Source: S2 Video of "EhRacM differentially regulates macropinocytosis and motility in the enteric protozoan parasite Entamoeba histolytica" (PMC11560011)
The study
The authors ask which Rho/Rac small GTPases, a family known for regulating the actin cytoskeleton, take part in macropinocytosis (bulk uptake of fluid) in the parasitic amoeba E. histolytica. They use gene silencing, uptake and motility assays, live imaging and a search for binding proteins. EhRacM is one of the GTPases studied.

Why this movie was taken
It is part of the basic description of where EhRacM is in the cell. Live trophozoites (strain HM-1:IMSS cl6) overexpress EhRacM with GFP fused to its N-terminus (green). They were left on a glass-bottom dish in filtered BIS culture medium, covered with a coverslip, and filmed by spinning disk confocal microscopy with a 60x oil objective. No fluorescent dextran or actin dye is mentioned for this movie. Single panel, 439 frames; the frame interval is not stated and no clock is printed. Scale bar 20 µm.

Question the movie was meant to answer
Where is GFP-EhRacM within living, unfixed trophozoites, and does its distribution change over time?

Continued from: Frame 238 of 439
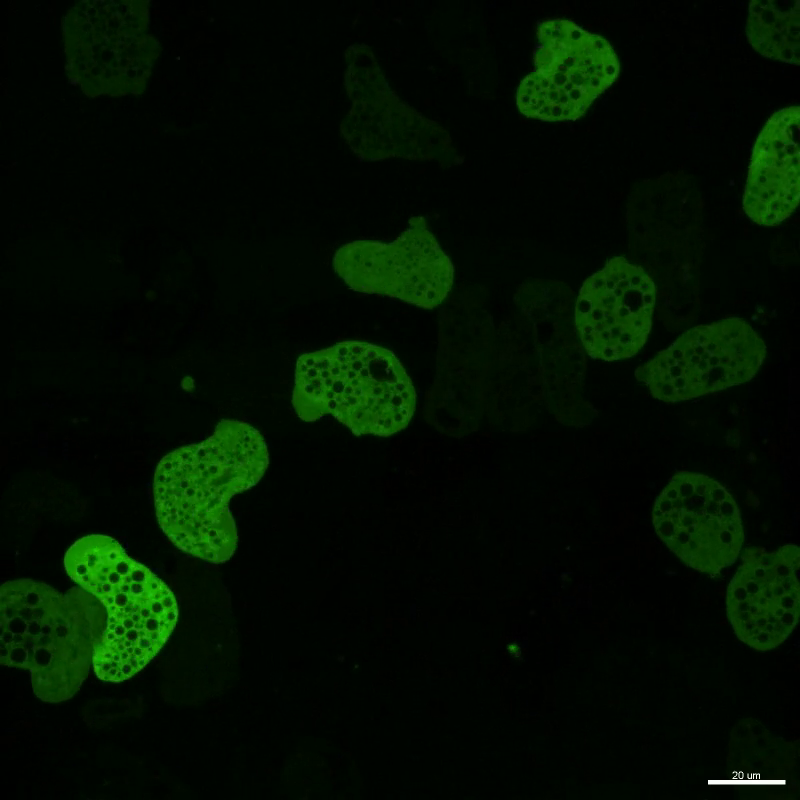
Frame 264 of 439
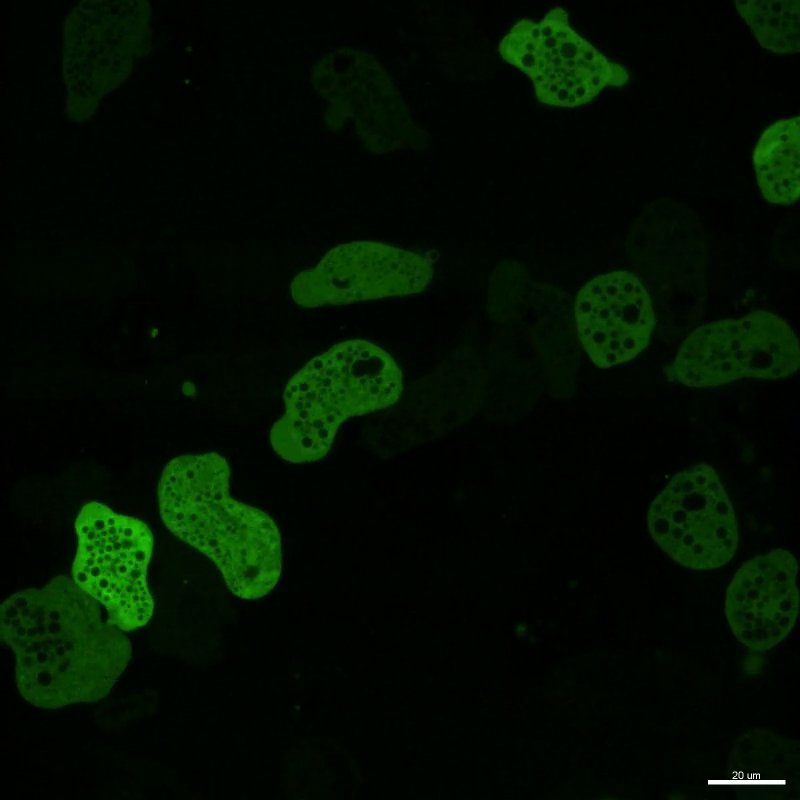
The trophozoites are still turning clear blebs into whole-cell fronts, and GFP-EhRacM flows with the cytosol. In the central cell, the lower bleb lengthens on a narrow neck, the neck widens, vacuoles enter, and a fresh clear cap forms. This time the large cavity stays at the opposite end, now the rear, and becomes irregular. Cavities are therefore not always carried to the front, perhaps because this one is too large or is held back.

The streaked cell commits to its lower lobe. Dark streaks run through its bent waist, then weaken as endoplasm passes and a cavity shows in the lobe, fading soon after. This again favours flow deforming compartments, though uptake or focus could explain the cavity.

The brightest cell fills its cap, compacts and starts a small bleb, while its neighbour spreads a vacuole-poor lobe beneath it. The smooth cell's cavity appears mid-body and narrows to a slit before a clear lobe emerges. No cavity has a convincing EhRacM-rich rim.

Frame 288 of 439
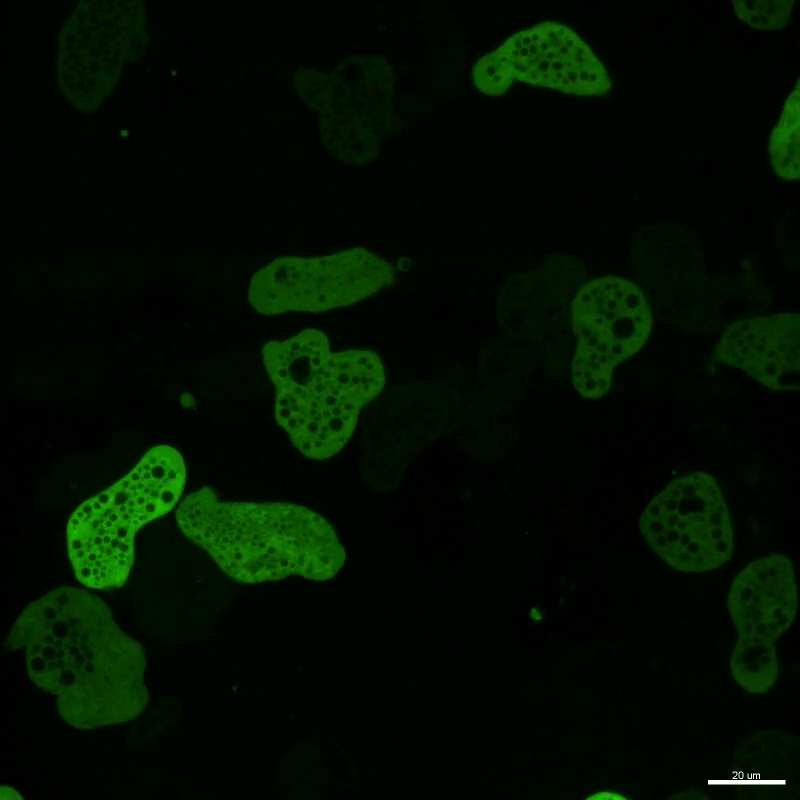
The trophozoites keep reversing polarity through blebs, and GFP-EhRacM follows the cytosol. The central cell fills its lower cap, then opens a clear bleb on its upper flank. Its large cavity narrows to a slit, shifts across the body and rounds up behind that bleb as vacuoles enter. Being too large or held back therefore does not explain why it stayed behind earlier; flow direction probably does.

The brightest cell extends a corner bleb into a long, vacuole-filled front and pulls away from its neighbour. The streaked cell turns its front, straightens and tapers behind; its streaks now run along the body, fitting cytosolic flow past aligned compartments.

The smooth cell's cavity rounds, becomes a crescent and is still discernible near the front, favouring deformation of one compartment. A small GFP-outlined ring separates from its rear, possibly shed membrane, though thin trapped cytosol could give that outline. At lower right, a necked bleb acquires a dark cavity, but no open cup or clear EhRacM-rich rim supports uptake there.

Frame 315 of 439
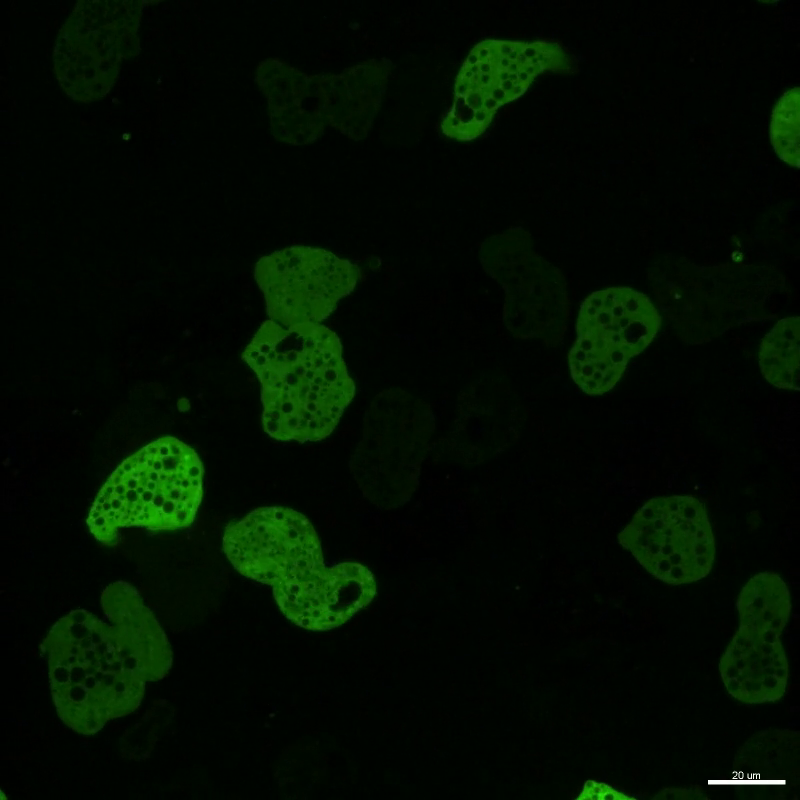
The trophozoites still turn blebs into fronts, and the streaked cell shows how a large cavity can enter one. It opens a clear bleb that fills with small vacuoles; a GFP-poor cavity then appears at the neck, slides into the bleb while enlarging within a few frames, and stretches into a crescent near the tip of the curling lobe. Appearing at the neck and moving in with the endoplasm fits a soft compartment squeezed through, or rising into focus. The cleft beside the neck could instead have pinched in medium, but no open cup is seen. GFP-EhRacM borders the cavity as a bright band, but thin cytosol squeezed against the cell edge could look the same.

The upper-right cell similarly gains a cavity in its filling bleb and keeps it near the new front as its rear tapers. At lower right, the cavity gives way to clustered vacuoles as the neck widens.

The brightest cell fills its cap and broadens sideways over a hooked rear. Its former neighbour, the large cell whose vacuoles cluster centrally, pushes out a long, vacuole-free lobe with no EhRacM-rich edge.

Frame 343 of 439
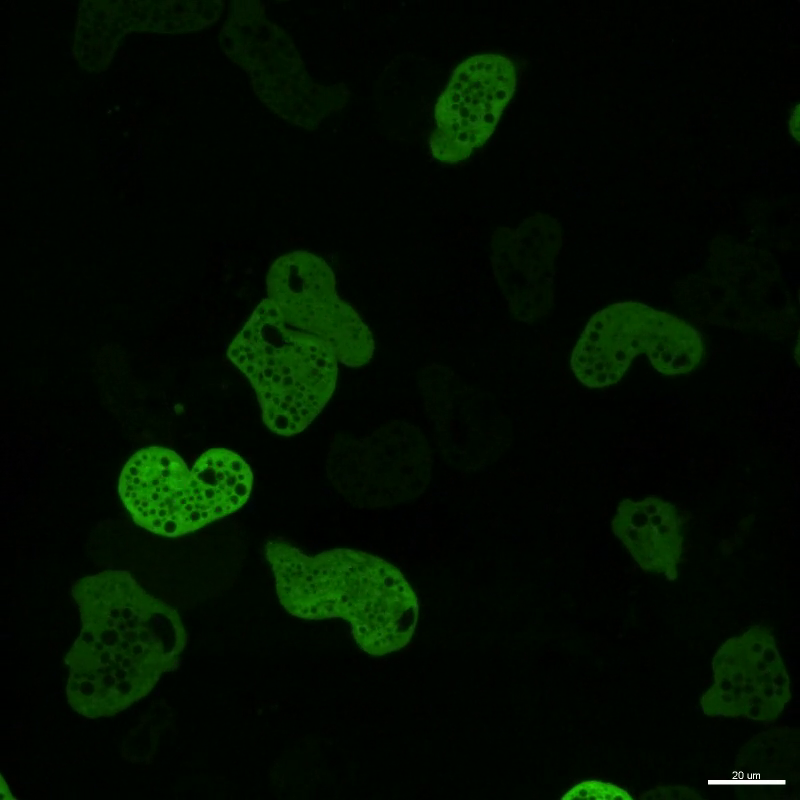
The trophozoites still convert blebs into fronts, with GFP-EhRacM following the cytosol. The brightest cell loses its rear hook, then squeezes a necked bleb from its flank; vacuoles fill it, and a dark cavity at the neck passes into the new lobe as the neck widens. This again supports flow carrying and deforming existing compartments.

The streaked cell keeps its cavity near the leading tip while its rear tapers and a clear bleb opens beside it. This persistence argues against a transient open cup and fits a closed compartment, but not how it formed. Its thin bright border never clearly outlasts or exceeds what squeezed cytosol would give.

The clear lobe of the brightest cell's former neighbour settles against the body and their cleft disappears. Well afterwards, a large cavity appears on that flank behind a thin arc of cytoplasm. A curling protrusion may have enclosed medium there, though a vacuole entering focus is possible; the arc is not EhRacM-rich. The smooth cell slides a lobe along the central cell, whose cavity narrows and rounds near the contact.

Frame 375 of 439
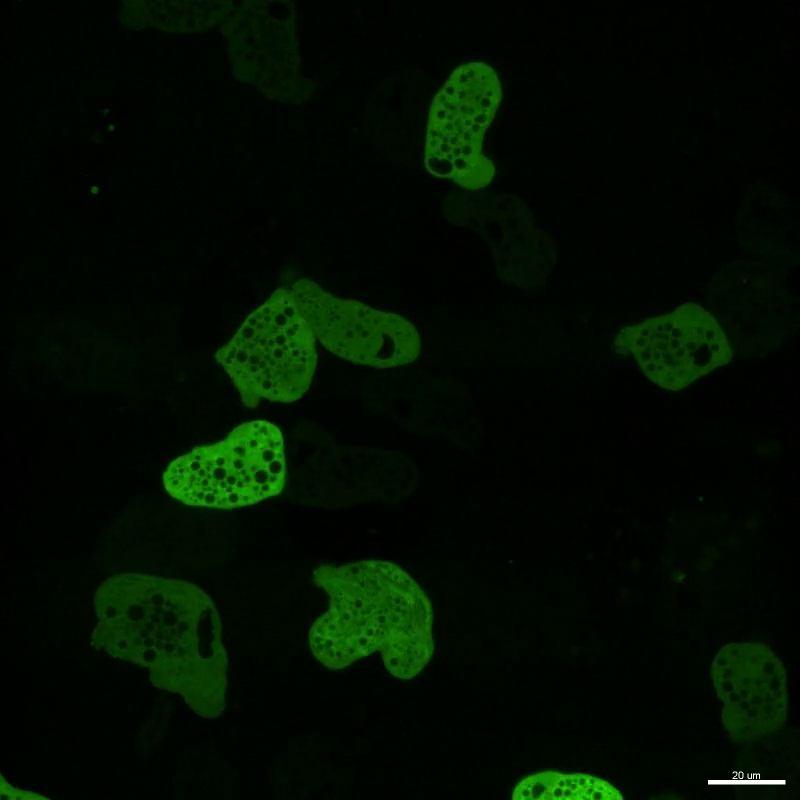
The trophozoites keep moving by pressure-driven lobes, and their GFP-EhRacM still goes with the cytosol. The smooth cell shows this flow best: its cavity travels from the upper end through the body to the opposite front, becoming a crescent as the cell slides off the central one. The central cell's own large, long-lived cavity draws out a tail beside the cleft between the two cells, shrinks and is gone within a few frames, with small round vacuoles left in its place. It may have broken up, emptied into the cleft or left focus.

The brightest cell's former neighbour blebs beyond its thin arc; its cavity rounds, then is drawn into a slit while the clear lobe extends past it. Its persistence fits a closed compartment, though not how it formed. The streaked cell's tip cavity vanishes early, by emptying, collapse or loss of focus. Two lobes follow, and fine bright lines reappear along the flank where the body bends, again fitting sheared cytosol, although membrane binding is not excluded.

The top cell's large cavity, already near its front, drops from view as a bleb opens and is soon back beside the clear lobe, so renewed uptake need not be invoked. The brightest cell straightens, then refills a new bleb with vacuoles. None of these cavities has a convincing EhRacM-rich rim.

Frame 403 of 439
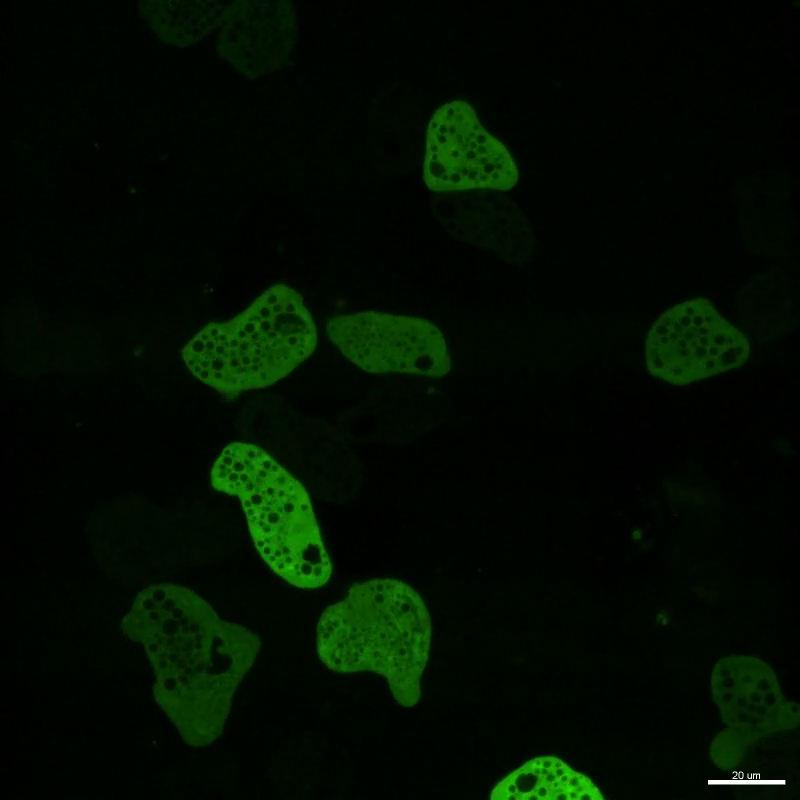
The trophozoites keep pouring endoplasm into new lobes, with GFP-EhRacM following the cytosol. In the brightest cell, a vacuole-filled lobe pushes out on a narrow neck and receives most of the body as the neck widens. A cavity in the old body elongates at the neck, passes through and ends irregular near the new tip. This sequence shows that a large cavity near a front need not have formed there.

In the brightest cell's former neighbour, the slit bends into a C around a knob of cytoplasm as a lobe bulges beside it, consistent with flow indenting a soft, closed compartment. The smooth cell's crescent rounds up as the cell leaves the central one, so its deformation is reversible.

The streaked cell merges its lobes and loses its tuft, then extends a narrow clear lobe. Lines along its flank persist, and a fine bright line appears in the body above the new neck, as expected if flow is starting to pull cytosol and compartments toward it. At lower right, clear lobes straddle a faint neighbour. They could be an engulfing cup or simply blebs spreading around it; neither they nor the cavities show a convincing EhRacM-rich edge.

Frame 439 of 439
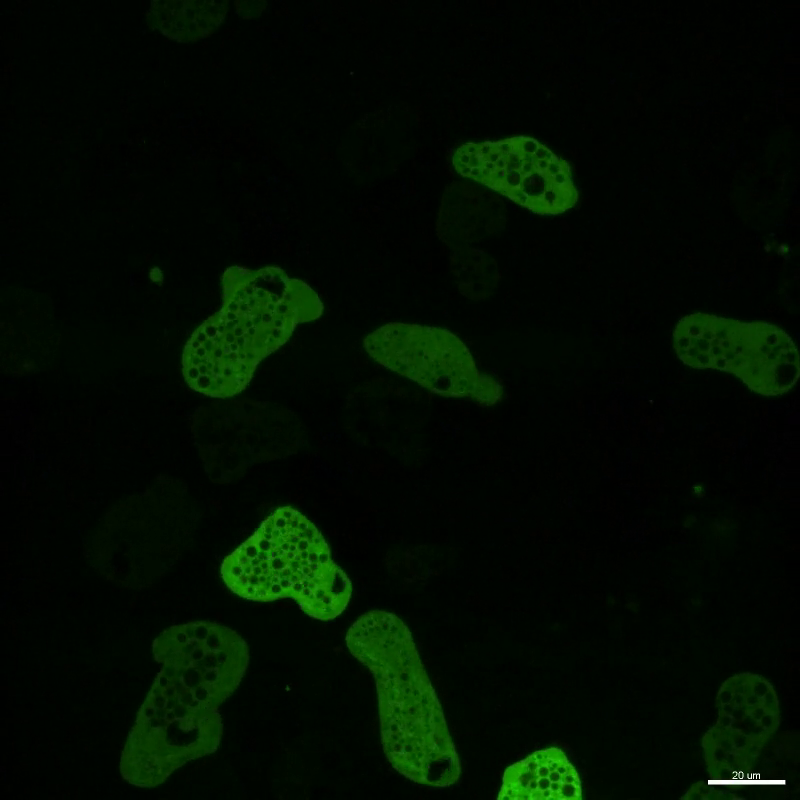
The trophozoites end as they began, turning blebs into fronts while GFP-EhRacM follows the cytosol. The streaked cell's narrow lobe lengthens, takes in small vacuoles and drains the body until the cell is elongated. Streaks converge on the neck while flow is squeezed through it. A GFP-poor slit remains in the flank just above the neck; a cavity swells from its lower end, passes through the neck trailing a thin tail back toward the slit, and settles at the lobe's tip. So this cavity came from the body. It also shows what at least one slit probably is: a large, flattened compartment that refills as it flows. No cup is seen. The right-hand cell also ends with a large cavity in its new front, though one already lay at that corner.

The cavity of the brightest cell's former neighbour opens, narrows to a slit and curves again, confirming a soft compartment. The brightest cell's cavity rounds, then flattens beside a new bleb.

Overall, the movie shows mainly cytosolic EhRacM without lasting enrichment at blebs or cavities. Brief or weak membrane recruitment remains possible, and uptake is unproven without tracer.

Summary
These *Entamoeba* trophozoites move by pressure-driven blebbing. Probably, actomyosin contraction pushes cytosol through a weak cortical site into a vacuole-free lobe. Its neck then widens, vacuolated endoplasm follows, and the rear shortens. GFP-EhRacM rides with this cytosol. No clock or interval is given, so times are frame numbers.

A clear lobe is present at frame 1 and has filled with vacuoles by 33. The central cell shows the cycle best: a necked bleb at 96, then whole-body elongation by 118. Fronts are replaced repeatedly: the central cell blebs from the opposite side at 214, and the brightest cell empties through a narrow neck by 403. Rears narrow into tufts that come and go.

Flow also carries and deforms large cavities. The central cell's cavity shifts and changes shape from 118 on and is gone by 352; the smooth cell's travels from one end to the other by 375. In the streaked cell, cavities pass through the neck into new lobes (304–307, 421–427). One pocket of medium was enclosed between two cells (104–114) but vanished without leaving a visible vacuole. No cup was seen closing.

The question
The movie answers partly. In these live cells GFP-EhRacM is mainly cytosolic and excluded from vacuole interiors. In 16 clear blebs it is even up to the edge and 4–22% dimmer (median 12%) than the cytosol between vacuoles. Its distribution changes continually, but mostly because cytosol and vacuoles move. There is no lasting enrichment at the plasma membrane, blebs, tufts or large cavities: averaged over several hundred measurements, signal rises from a cavity to the cytosolic level without a peak. A common rim about 30% above cytosol would have shown; a rare, weaker or brief one could be missed. Bright streaks (1, 56, 166, 238) and the band around the cavity at 315 are the best hints of membrane association, though squeezed cytosol could explain them. In other work, tagged EhRacM reaches macropinosomes mainly after actin coat loss and is absent from forming cups, while endogenous EhRacM also marks the periphery and pseudopods (PMC13327543). Missing rims here therefore do not exclude uptake, and overexpression may mask a membrane pool. Without tracer, macropinosomes cannot be identified; activity is not reported.

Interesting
1. In the streaked cell, a GFP-poor slit swells into a round cavity as it enters the neck (417–427). Some slits are therefore probably large compartments flattened by flow, and a cavity near a front need not be newly made. Elsewhere a cavity grows among clustered vacuoles (192–222), probably by fusion. Confidence is moderate for slits and low for fusion. Fast z-stacks with pulsed dextran and a membrane dye would test both, and show whether streaks beside slits carry EhRacM.

2. Clear blebs are dimmer than endoplasm between vacuoles. Blebs may be thinner than the optical section, or endoplasmic membranes may hold some EhRacM back. The difference is clear; its cause is not. Soluble red protein expressed with GFP-EhRacM would separate them by ratio; nucleotide-locked mutants would show whether activation matters.

3. Trophozoites differ in vacuole content: the smooth cell has few visible vacuoles, others are packed. This may reflect feeding history, focal plane or EhRacM dose. The difference is clear; its cause is not. Measuring vacuole volume against GFP intensity in z-stacks, with GFP-only and silenced cells, would test dose.

